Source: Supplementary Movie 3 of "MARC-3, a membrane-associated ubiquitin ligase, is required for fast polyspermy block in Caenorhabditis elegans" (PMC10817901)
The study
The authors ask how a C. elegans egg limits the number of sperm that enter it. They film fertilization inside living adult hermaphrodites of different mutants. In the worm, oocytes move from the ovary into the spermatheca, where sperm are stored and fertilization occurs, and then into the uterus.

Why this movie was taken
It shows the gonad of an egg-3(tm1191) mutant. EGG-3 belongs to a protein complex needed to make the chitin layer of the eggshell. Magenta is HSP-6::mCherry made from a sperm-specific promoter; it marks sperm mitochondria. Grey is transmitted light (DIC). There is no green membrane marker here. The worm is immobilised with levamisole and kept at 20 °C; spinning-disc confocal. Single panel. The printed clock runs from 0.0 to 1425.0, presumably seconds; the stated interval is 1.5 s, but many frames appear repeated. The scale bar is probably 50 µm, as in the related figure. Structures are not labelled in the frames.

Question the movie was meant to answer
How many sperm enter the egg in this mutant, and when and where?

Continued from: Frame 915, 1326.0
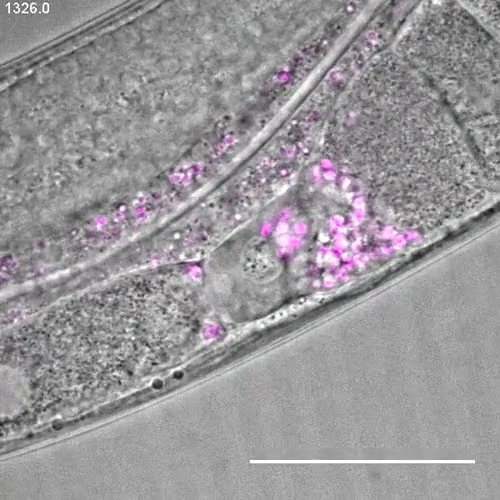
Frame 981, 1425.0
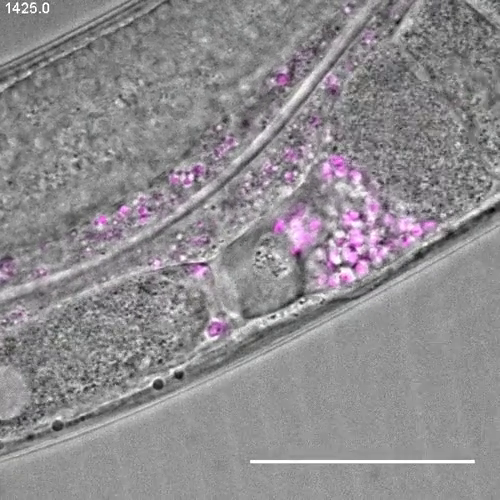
The egg's last visible group of paternal mitochondria leaves this plane: the HSP-6::mCherry spot on the intestinal side slides about 3 µm farther toward the trailing end, dims by 1341 s and is not recognisable from 1359 s, probably through streaming or refocusing rather than breakdown. No sperm visibly crosses the egg's trailing face, so two entries remain likely from the earlier paired groups, with the time and place of the second unresolved.

The gonad makes another lurch. The spermatheca and uterine sperm move together about 6 µm toward the uterus between 1368 and 1395 s, then slip about half way back by 1425 s. The neck clusters move only about 2 µm and the body wall hardly at all, so the gonad is probably stretching or sliding within the body, perhaps by contraction of its wall. The walls of the closed neck also become clearer.

The pale, yolk-poor zone seen earlier on the egg's side of the sperm file is no longer visible, so the meiotic spindle region cannot be followed. The pale tissue on the spermathecal side of the file, with refractile bodies, is a separate place, probably uterine lumen or valve. The waiting oocyte's nucleus is round and sharp-edged, so it has not visibly matured.

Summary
The gonad works as a one-way line, bringing each mature oocyte to stored sperm and passing the egg to the uterus. The foremost oocyte waited with sperm already against its surface; its nucleus became indistinct from 84 s, probably as the envelope broke down. It entered the spermatheca at about 210–258 s, meeting the stored sperm by 231 s. The spermatheca then held it for about four minutes while sperm were squeezed into a cap at its leading face and, later, along its flanks. The valve opened after 492 s; most of the egg was out by 546 s, and the spermatheca refolded around its retained sperm and a small granular body. Uterine sperm then packed against the egg's trailing face, where none visibly crossed. Paternal HSP-6::mCherry groups came and went inside the egg, near its leading end at about 348–390 and 501–516 s and elsewhere between 864 and 1344 s, probably with streaming, focus and repeated lurches of the gonad of up to 6 µm. By 1425 s the next oocyte had a sharp-edged nucleus and had not visibly matured.

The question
The movie answers partly: two sperm probably entered. Two HSP-6::mCherry groups lay inside the egg at about 1080–1179 s, closing from about 13 µm apart at 1080 s to about 7 µm at 1152 s, and the authors point an arrow at each at 1114.5 s; a fainter pair was already present at 915–942 s. One group could have split, but in other work one sperm's mitochondria move as a single unit (PMC11288632). The first probably entered at the leading end at about 231 s, where the authors' first arrow points; a pale granular spot just inside that end at 348–390 s supports this. Their arrow at 469.5 s suggests a second, about four minutes later, at the flank before exit. There I see only contact, and the clearest flank sperm later stay behind in the spermatheca, so the second time and place remain tentative. One plane could miss entries, and no control appears here to tie the result to EGG-3; other work reports polyspermy after EGG-3 depletion in only some embryos and disagrees about it (PMC5603424).

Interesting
1. A rounded, granular body about 7 µm across sits in the spermatheca from about 620 s, including 795, 1152 and 1425 s, but not at 0.0 s. Granules left at the egg's trailing part at 510–530 s can be followed, faintly, to the same place, so it is probably egg cytoplasm pinched off during exit, perhaps because the egg surface is weak. Confidence is moderate for the origin and low for the cause. Labelling yolk and egg membrane, with z-stacks in wild type and mutant, would decide.

2. Sperm beyond the distal neck touch oocytes before maturation without visible entry (0.0 and 795–1425 s). Oocytes may become fusion-competent only at maturation, or sheath may separate the cells. Confidence is moderate for the contact and low for the cause. Sheath and oocyte membrane markers would test this.

3. Sperm pack against the uterine egg for over ten minutes without demonstrated entry. A block independent of the chitin layer may persist, or these sperm may be fusion-incompetent. Confidence is low, given one plane. Volumetric imaging with membrane and sperm DNA markers would test it.

